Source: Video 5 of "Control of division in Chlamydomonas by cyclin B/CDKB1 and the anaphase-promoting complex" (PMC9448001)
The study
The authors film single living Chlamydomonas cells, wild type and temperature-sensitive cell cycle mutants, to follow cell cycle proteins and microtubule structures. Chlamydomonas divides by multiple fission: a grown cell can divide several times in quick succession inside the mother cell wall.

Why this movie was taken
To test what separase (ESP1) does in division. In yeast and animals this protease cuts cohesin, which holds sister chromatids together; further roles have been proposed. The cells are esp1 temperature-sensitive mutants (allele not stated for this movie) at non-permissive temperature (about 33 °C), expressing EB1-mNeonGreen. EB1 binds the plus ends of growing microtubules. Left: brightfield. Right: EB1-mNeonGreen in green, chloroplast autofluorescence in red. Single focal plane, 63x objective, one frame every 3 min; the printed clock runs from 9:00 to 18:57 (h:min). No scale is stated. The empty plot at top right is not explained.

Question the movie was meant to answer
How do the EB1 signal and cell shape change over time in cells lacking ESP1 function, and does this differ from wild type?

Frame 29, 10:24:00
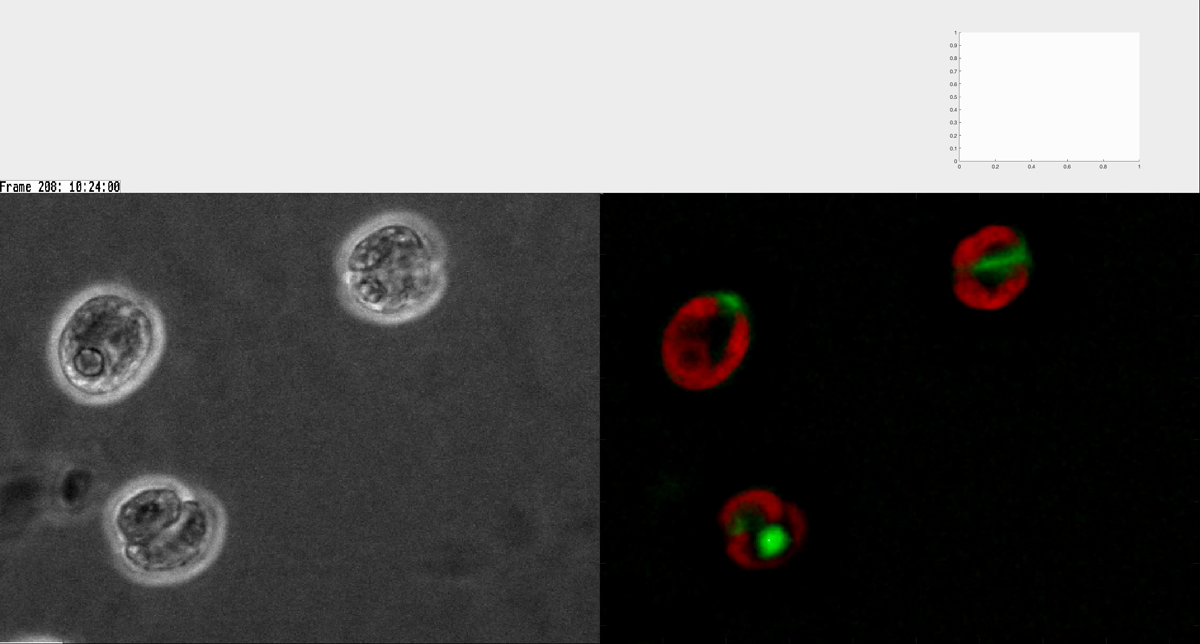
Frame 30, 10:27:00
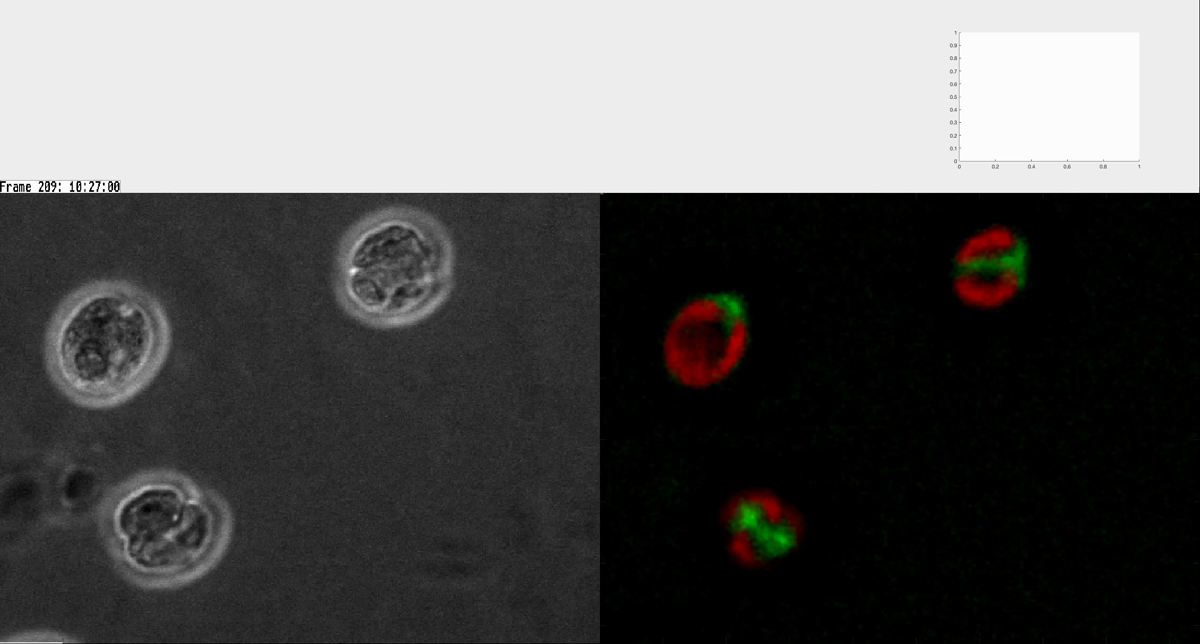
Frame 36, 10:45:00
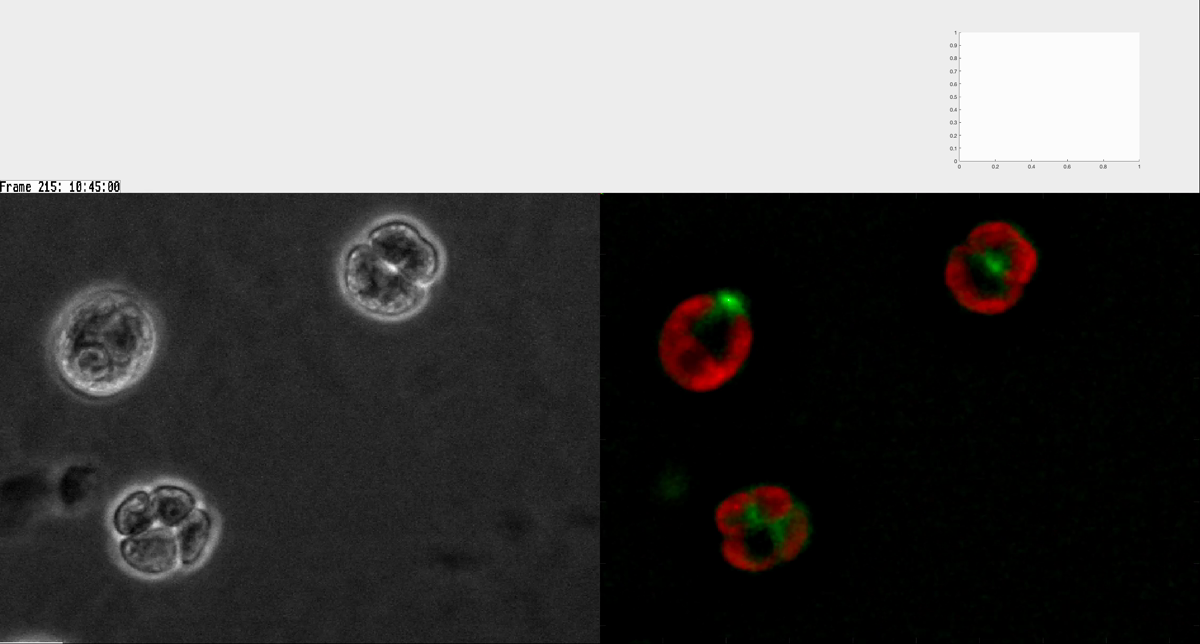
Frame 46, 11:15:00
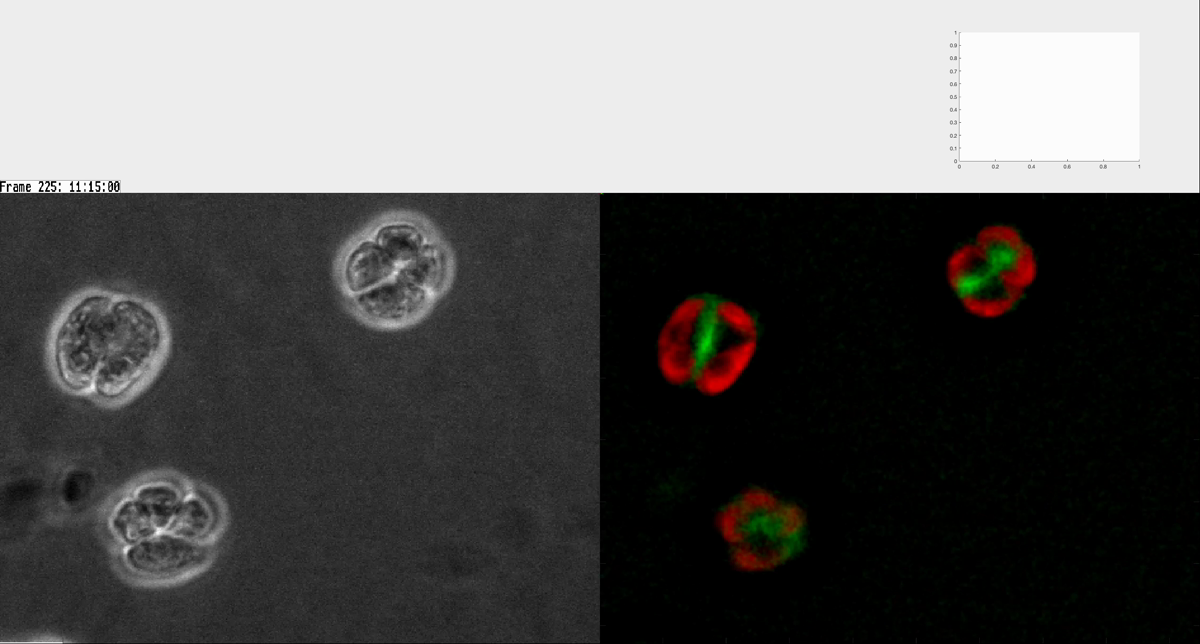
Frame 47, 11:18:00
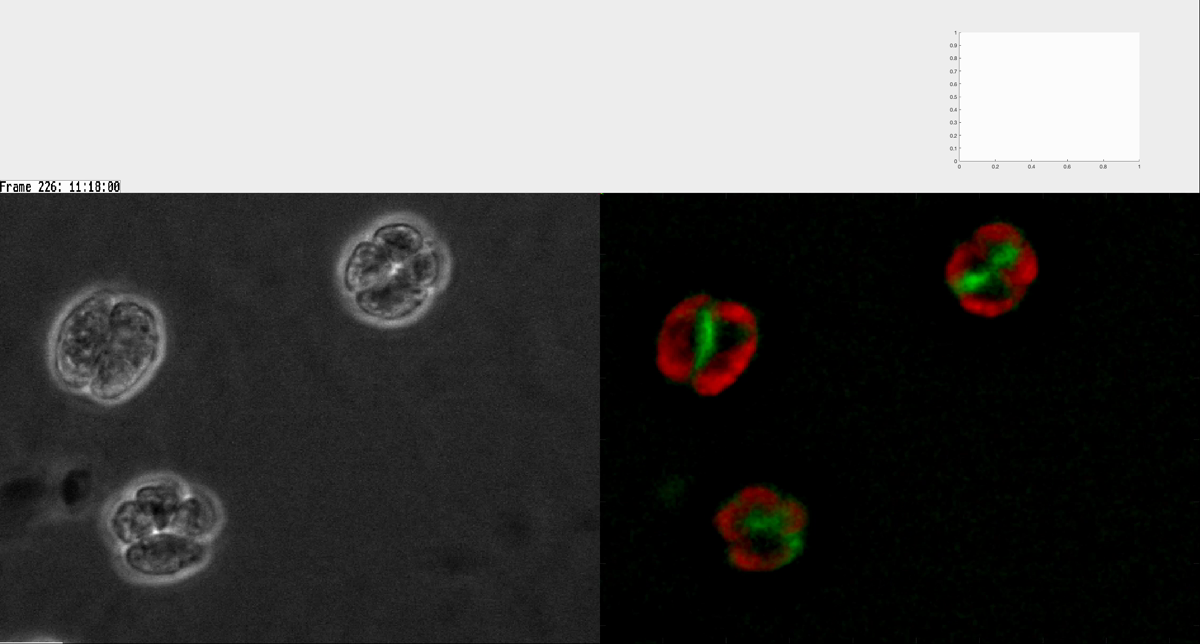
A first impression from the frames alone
The second-round spindle-like EB1 mass lies mainly in one half in all three cells. Seen: each cell first forms one EB1 mass and cleaves. At the second round a compact bright mass fills one half, while the other half shows only faint or smaller EB1. The study's wild-type movie has two matched spindles in one frame at this point. Inference: without cohesin cutting, the chromosomes and perhaps the competent spindle poles pass as one unit to one daughter, leaving a sister with little or no DNA. The repeat in three cells makes a chance focal effect less likely, but one focal plane and unlabelled DNA do not exclude it.

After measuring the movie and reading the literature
Second spindle starts one-sided in separase-mutant algae
In three of three filmed algal cells lacking normal separase, the second division began with one compact, spindle-like microtubule mass in one half of the cell, clearly in two cells and weakly in the third, and within minutes the other half also lit up and began to cleave.

The tests that would settle the cause, z-stacks and a DNA or pole label in these cells, cannot be run: the movie has one plane and only EB1.

Chlamydomonas normally doubles its spindles. The one wild-type cell in S4 shows two EB1 masses of similar peak brightness at the second round (148, 132) and four at the third, in one plane; Fig 7 shows the same.

In the separase mutant the first round looks ordinary. At the second, one compact mass appears first in one half in three of three cells. The contrast is strong in one cell (210 against 30), about twofold in another, and only about 1.4-fold in the third, whose halves hold nearly equal summed EB1. Some asymmetry was already there before the spindle. In the one cell that could be followed, the third round again shows a single mass, for about 18 minutes. The first reader's observation therefore holds for one to three frames, not beyond.

Next, the other half brightens in all three cells and in two surpasses the first half (202 against 160; 207 against 161). Brightfield shows clear cleavage of that half in two of three cells, in one of them before its sister; in the third it is only notched and may later regress. The signal lies at the notch and coincides with furrow formation in the first half, so I read it as a polar or furrow array. Its compact shape in two cells also fits a late, small spindle, which I cannot exclude.

The best explanation is ordinary: uncut sister chromatids stay in one nucleus, it goes to one half, and the spindle forms there. The paper reports one large re-replicating nucleus in one cell body of esp1 in other, fixed-time samples and sets aside the later cycles of this movie as difficult to interpret. The link to DNA in these three cells is inference. The suggestion that competent poles also pass to one half is poorly supported, since the other half makes EB1 arrays.

The part worth pursuing is that other half. If it lacks DNA and spindle, cleavage there would not need either. The first-to-second interval (33-42 min) is near wild type, but the second-to-third took about 84 min in the left cell, so timing is not normal throughout.

All counts are three mutant cells from one movie against one wild-type cell. Seven searches (36-39 group) found no description, but the earlier paper cited for esp1 could not be read, so novelty is uncertain.

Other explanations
1. Delayed or smaller second spindle (asynchrony or unequal DNA), about 0.2. For: compact mass in the other half at lowest 31 and upper 44-45, about 45-80% of the first mass's area at half maximum. Against: it coincides with the furrow signal in the first half and lies at the chloroplast notch; in the lowest cell median EB1 in that half rises (5 to 17 to 10), while the paper reports comet suppression during a spindle; this median test is weak because gain varies, and the upper cell is ambiguous.
2. Second spindle out of focus, about 0.08. For: one plane; the paper warns of single-plane geometry. Against: 3 of 3 cells; the one WT cell shows all masses in one plane.
3. Display artefact, below 0.01: comparisons are within a frame.
4. Poles all inherited by one half: low, since the other half makes EB1 arrays, but untested.

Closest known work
PMC9448001 (opened, the only paper opened): same mutant, one large re-replicating nucleus in one cell body while cytokinesis continues. What is left as new: live order of events, namely one mass first in one half (3 of 3), followed by EB1 in the other half and its cleavage (2 of 3 clear). Its ref 28, cited for the same phenotype, was not found and could contain this. Search hits not opened, leads only: PMC8081180 (Chlamydomonas replication mutants without spindles), PMC2659751 (Entamoeba, cytokinesis uncoupled from the nuclear cycle), PMC4544045 (Drosophila neuroblasts, spindle-independent furrow positioning).

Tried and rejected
Between-frame brightness comparison: rejected because gain varies. Comet suppression in the spindle-less half: suggestive in the upper cell (median 16 to 2), not separable from gain. Third round: scorable only in the left cell. Half-maximum segmentation of S4 also caught the bright plot margin, which was ignored; it gave one object instead of two at some neighbouring frames (44, 46). S9 not scored. Normal cell-cycle timing: kept only for rounds 1 to 2, since round 2 to 3 took about 84 min in the left cell.

